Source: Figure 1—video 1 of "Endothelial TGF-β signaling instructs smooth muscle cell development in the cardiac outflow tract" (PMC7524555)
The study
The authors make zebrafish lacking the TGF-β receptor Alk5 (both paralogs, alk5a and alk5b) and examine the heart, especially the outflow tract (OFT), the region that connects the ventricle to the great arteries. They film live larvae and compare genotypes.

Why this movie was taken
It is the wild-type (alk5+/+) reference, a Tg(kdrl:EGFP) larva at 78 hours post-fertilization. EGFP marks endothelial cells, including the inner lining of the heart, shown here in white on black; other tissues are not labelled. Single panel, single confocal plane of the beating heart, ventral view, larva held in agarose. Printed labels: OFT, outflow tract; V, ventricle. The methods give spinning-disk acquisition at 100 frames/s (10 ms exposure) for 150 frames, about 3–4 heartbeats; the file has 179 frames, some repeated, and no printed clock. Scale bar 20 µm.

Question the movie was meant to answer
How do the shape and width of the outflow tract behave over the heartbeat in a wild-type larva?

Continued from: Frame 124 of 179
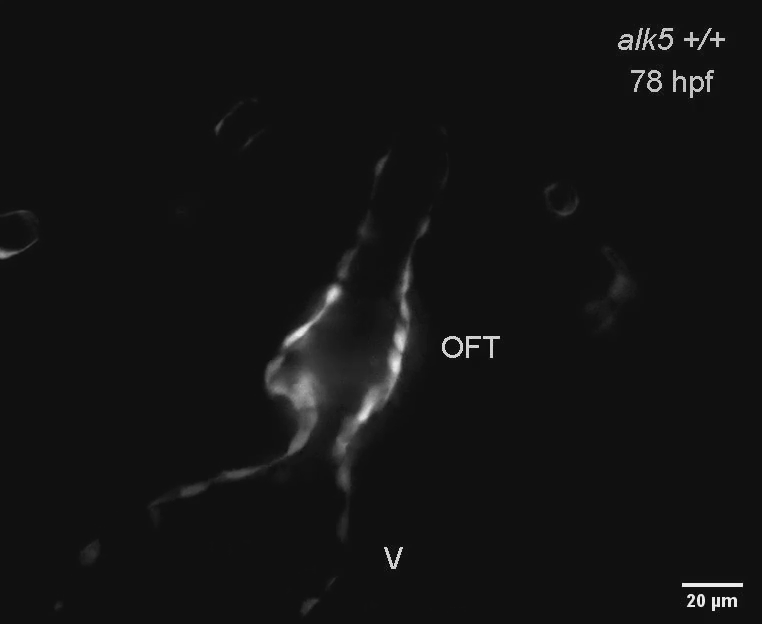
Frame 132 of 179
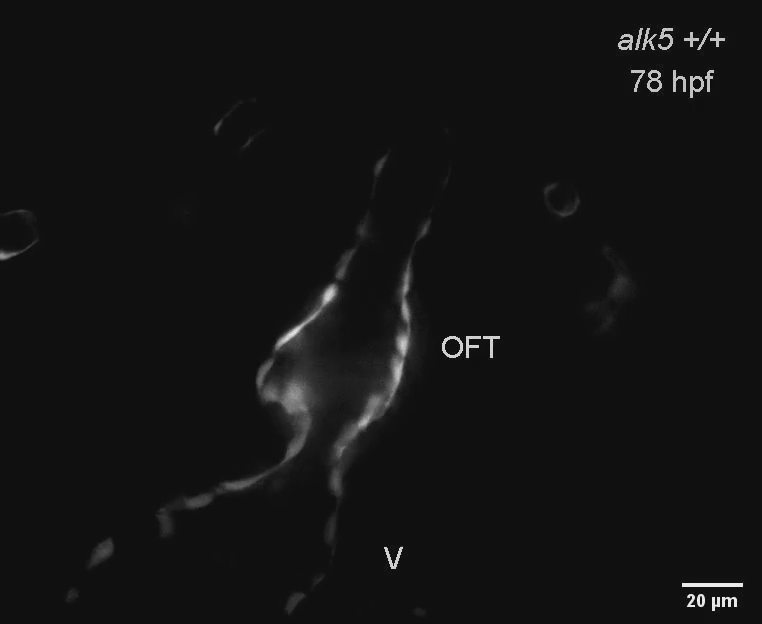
The ventricle is contracting and probably ejecting through an open outlet, while the OFT reaches nearly its fullest size of this beat. Its visible endocardial walls converge by about 4 µm each, and the visible chamber loses almost a fifth of its area. A mere sideways shift of the heart does not explain this. The lining stays mostly smooth, with only slight shortening away from the neck, so the crumpling of earlier contractions has not yet developed near the outlet.

The neck widens slightly to about 9 µm and holds as both its sides shift together by about 2 µm, so junctional muscle is not yet squeezing.

The OFT widens by about 3 µm, fastest early and then levelling off. Its basal bulge moves most, but the opposite wall also bows out by up to about 1 µm, favouring inflow over pulling alone. The OFT thus stretches most in the first third of the visible shortening. Parts of the ventricle beyond the plane may shorten earlier than the lining next to the outlet, which would explain so large a response to so modest a change here.

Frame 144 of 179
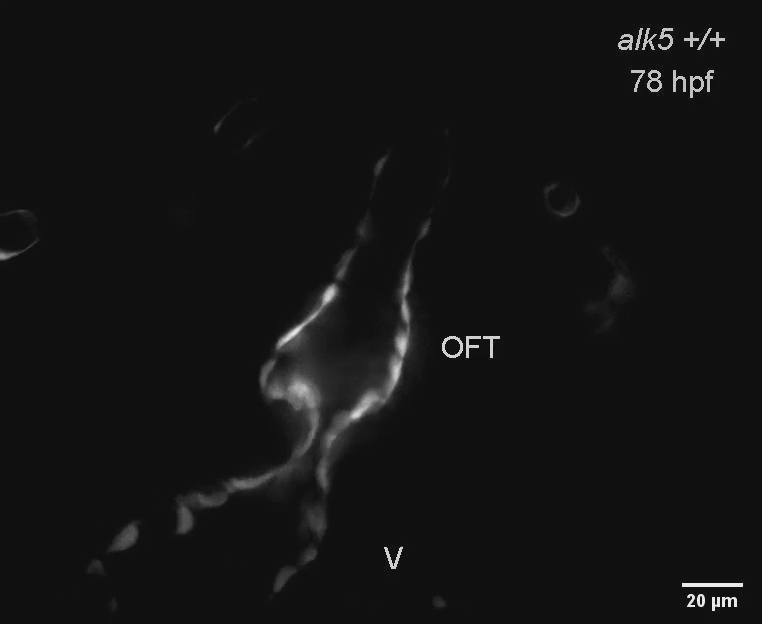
The ventricle continues its contraction and probably its ejection. Its visible endocardial walls draw in by about 4–12 µm, and parts of the lining far from the OFT shift toward the outlet. The endothelium on both walls bunches into short, thick cells, most clearly opposite the basal bulge, as shortening myocardium would make it, although some cells enter the plane.

The neck narrows through most of the interval, from about 9 to 1–2 µm, as both walls move in by about 4–5 µm. That two-sided motion again fits a muscular ring squeezing. It overlaps with chamber shortening, so the junction lags the chamber by only a short time.

The OFT loses just 1–2 µm of width, while its funnel-shaped floor flattens into shoulders around the neck. As in earlier beats, it filled in the first third of the visible ventricular shortening and hardly widens during the rest. Inflow may by then only balance drainage, or the wall may resist more stretch; the movie cannot separate these.

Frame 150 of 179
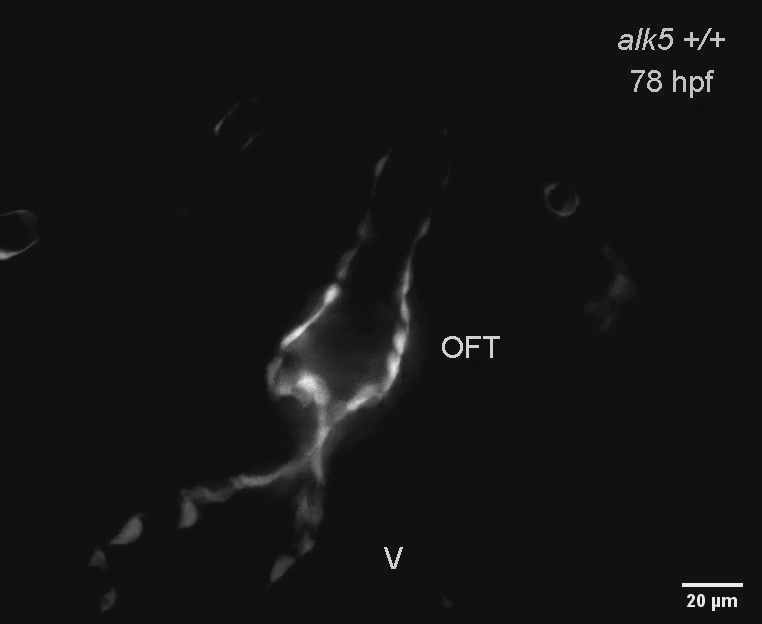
The ventricle shuts its outlet for the fourth time, probably ending ejection. The endothelial walls of the neck close the last 1–2 µm within about 20 ms, first touching partway along the neck, and stay in contact. The contact lengthens to roughly 8–10 µm as both walls move in, again fitting a squeeze by the unlabelled junctional muscle. Closure falls about 45 frames after the previous one, so the beat is regular, although repeated frames may shorten the true period.

The ventricular endocardium still creeps about 2–3 µm inward and toward the outlet, and its cells remain bunched, so relaxation has not visibly begun. The thick fold above the neck tips and rises slightly into the OFT, probably as the shortening junction pulls and pushes its base.

The OFT narrows by about 2–3 µm, mainly at its bulging base, as its inlet shuts, while its arterial end holds. Recoil and drainage probably contribute, but the moving fold shows that part of this narrowing may be imposed from below.

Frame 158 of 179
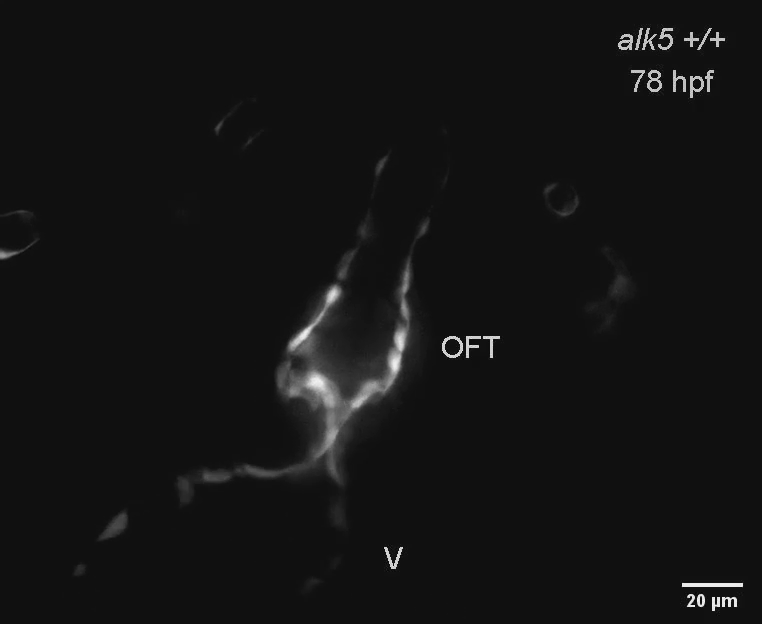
The ventricle ends its contraction and turns to relaxation behind a closed outlet, as it has after each closure. For about the first 40 ms its far endocardium still moves inward and toward the outlet by roughly 4–6 µm. In the next 40 ms or so, that wall swings outward by about 10 µm near the neck while cells farther down fade from the plane. The buckled lining opposite straightens and thins, as re-lengthening myocardium would make it.

The neck walls stay in contact throughout, with a splayed ventricular end, so junctional muscle probably still holds them after the chamber wall lets go.

The OFT narrows steadily by another 3 µm at its bulging base, with little change at its arterial end. About half of this comes before the neck's late 3 µm sideways shift. Recoil with drainage therefore probably drives the early part, while the moving neck may carry the basal fold later, so at frame 150 I may have overstated narrowing imposed from below.

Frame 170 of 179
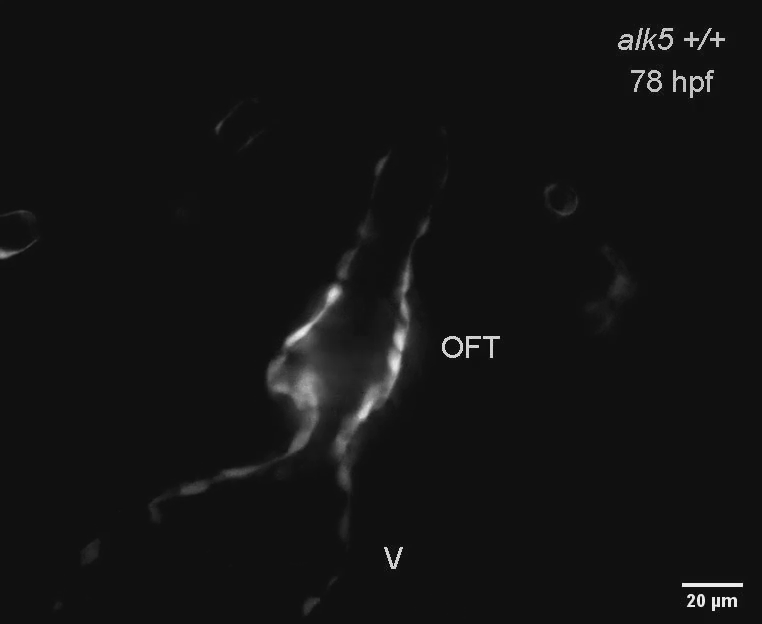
The ventricle finishes relaxing, and its outlet reopens for the fourth recorded time, as expansion gives way to the next contraction. One ventricular wall swings out by about 5 µm and holds while the endothelium opposite straightens and thins, as if re-lengthening myocardium were stretching it. In the last 20–30 ms the same wall comes back by about 5 µm, and the chamber stops growing.

The neck stays shut for roughly the first 50–60 ms as its contact peels from the OFT side, leaving the last touching point at the ventricular end. A 1 µm slit then widens, at an increasing rate, to about 7 µm within some 40 ms. Most of this opening comes from one neck wall, which moves out by about 4 µm and carries the thick fold.

The slit precedes the basal OFT's widening of about 3 µm, so junctional muscle probably releases first, and the wider opening comes as the ventricle starts to contract. The middle of the OFT also gains about 2 µm, while the arterial end and opposite wall hold nearly steady, so early inflow and pulling from below may both act. The neck has been shut for about 40% of the cycle, spanning the end of contraction and nearly all of the refilling, which is when closure would restrain backflow.

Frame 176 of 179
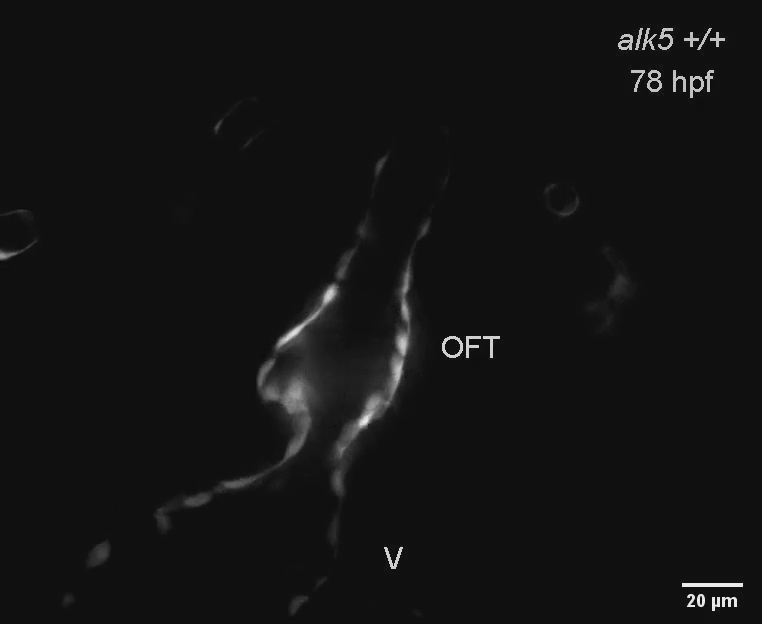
The OFT fills with a new pulse as the ventricle contracts. The OFT's bulging base and the thick fold move outward together by about 3 µm, fastest early, and the neck widens from about 7 to 9–10 µm. The thin endothelium above the bulge also moves outward, less and less toward the arteries, and the opposite wall bows by less than 1 µm. That gradient fits inflow into a chamber that yields most at its base, though pulling by the moving neck remains possible there.

The visible ventricular walls converge gradually by about 3 µm each, one of them also moving away from the OFT, and the visible chamber loses about a seventh of its area. Their lining stays smooth and thin, as it did before the endothelium buckled in the two preceding contractions, so shortening near the outlet is still modest. A shift through the plane could contribute.

Across the recorded beats, this wild-type OFT widens and narrows by several micrometres, mostly at its base, and returns to a similar size. That fits a compliant wall that recoils without progressive overstretching.

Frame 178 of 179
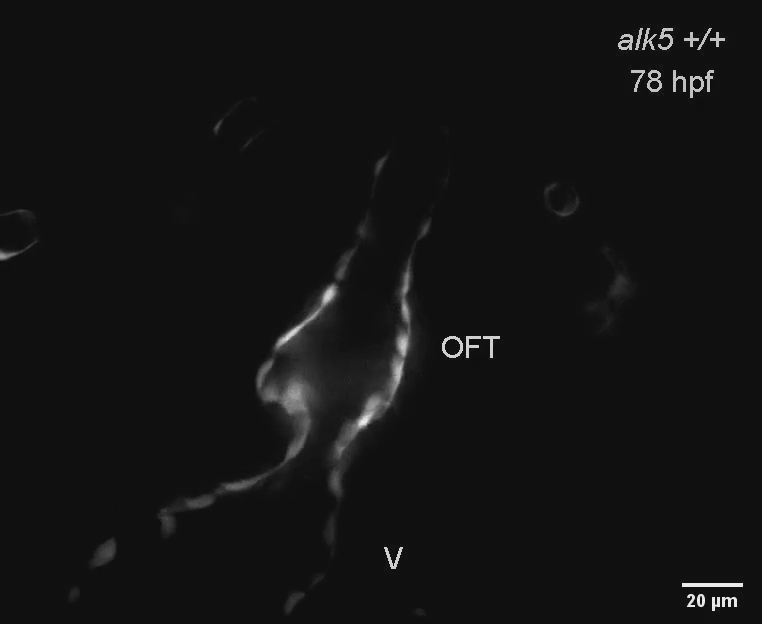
The ventricle is about a third of the way through its visible shortening, while the OFT stops widening and holds near its fullest size. In this last short step, only 10–20 ms, the visible endocardial walls converge by roughly 1–2 µm each. The cells farthest from the OFT move most, the ventricular side of the neck moves in by about 1 µm or less, and the thick fold and OFT base hardly move. That gradient fits shortening that begins in the chamber and reaches the junction later, and is hard to explain by the whole heart shifting sideways. The lining is still smooth, so shortening next to the outlet is slight, and some of the motion could be tissue passing through the plane.

The neck stays open at about 9 µm, leaving a path for ejection. The OFT's width has levelled off although the ventricle still has most of its shortening ahead, as in the earlier beats. This beat's widening thus again came early in ejection, through inflow with perhaps some pulling from below. The recording ends before this contraction closes the outlet.

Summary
The ventricle ejects rhythmically through a neck that opens and closes into a distensible OFT. The kdrl:EGFP endothelium traces the lumen, while the driving muscle is unlabelled. The outlet closes near frames 7, 54, 100 and 147. One frame in six is a repeat, so a beat of about 46.5 file frames lasts roughly 0.39 s at 10 ms per frame, or about 155 beats per minute. After each closure the ventricle finishes shortening, then relaxes and refills behind a closed neck. The neck has been shut for about 40% of the cycle when it reopens, near frames 26, 72, 119 and 166, as the visible chamber reaches its largest size.

The visible ventricle begins to shrink as the neck gapes, and the OFT widens with it, nearing full size around frames 36, 82, 130 and 176. The ventricular endocardium then buckles as contraction builds (frames 50, 98 and 144), and the OFT stays nearly full until the neck is almost shut. It narrows through closure and early relaxation, probably by recoil and drainage, then holds its smallest size until the next opening. In the paper's brightfield film of the same larva, blood enters the OFT from a full ventricle as the neck opens, and inflow stops before the ventricle re-expands, which supports open neck as ejection. Flow, pressure and muscle activity are not reported in this movie itself.

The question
The wild-type OFT stays pear-shaped and changes width modestly and repeatably. Across its axis at the bulging base, it swings between about 38 and 44 µm, a change of about 6 µm or 16%. Halfway toward the arteries the change is about 1.5–2 µm (5%), and at the arterial end about 1 µm. The base becomes funnel-shaped as the neck opens (frames 33, 81, 132, 178) and flattens as it closes (50, 98, 144). Frames 18, 64, 112 and 158 show narrowing behind the closed neck. Maximum and minimum widths repeat within a few tenths of a micrometre, without progressive dilation.

The movie answers this clearly for one larva and plane, but only partly for true volume, since the heart moves through the plane. It cannot show what Alk5 does without mutants.

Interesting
1. The OFT takes up most of its stretch at the start of ejection: about 90% of its widening is complete when the visible ventricle has lost only about a fifth of the area it will lose (frames 28–36, 75–82, 122–130). The wall may stiffen as it stretches, drainage may catch up with inflow, the neck may pull the base, or unseen parts of the ventricle may shorten before the lining near the outlet. The timing is fairly certain in this plane, the cause is not. Image labelled blood cells, myocardium and OFT together in fast volumes.

2. The neck shuts without its thick folds meeting (frames 56, 105, 150), before the ventricle finishes shortening, and stays shut through relaxation. In other work the OFT has endothelial cushions by 72 hpf but functional leaflets only at 144 hpf, with some reversing flow until then (PMC6779468). The junction may therefore act as a sphincter, or as pressed-together cushions, before leaflets mature. Repeated closure in this plane is certain, muscular control only likely. Image myocardial calcium with endothelium and blood flow, then stop contraction to separate active squeezing from passive collapse.

3. One basal wall does most of the moving, while the opposite wall and arterial end change by only 1–2 µm. Wall stiffness or smooth muscle and matrix could be uneven, or the neck could simply pull one side. The asymmetry is clear in this plane, its cause uncertain. Map elastin and smooth muscle, and measure strain in three dimensions with the heart beating and stopped.

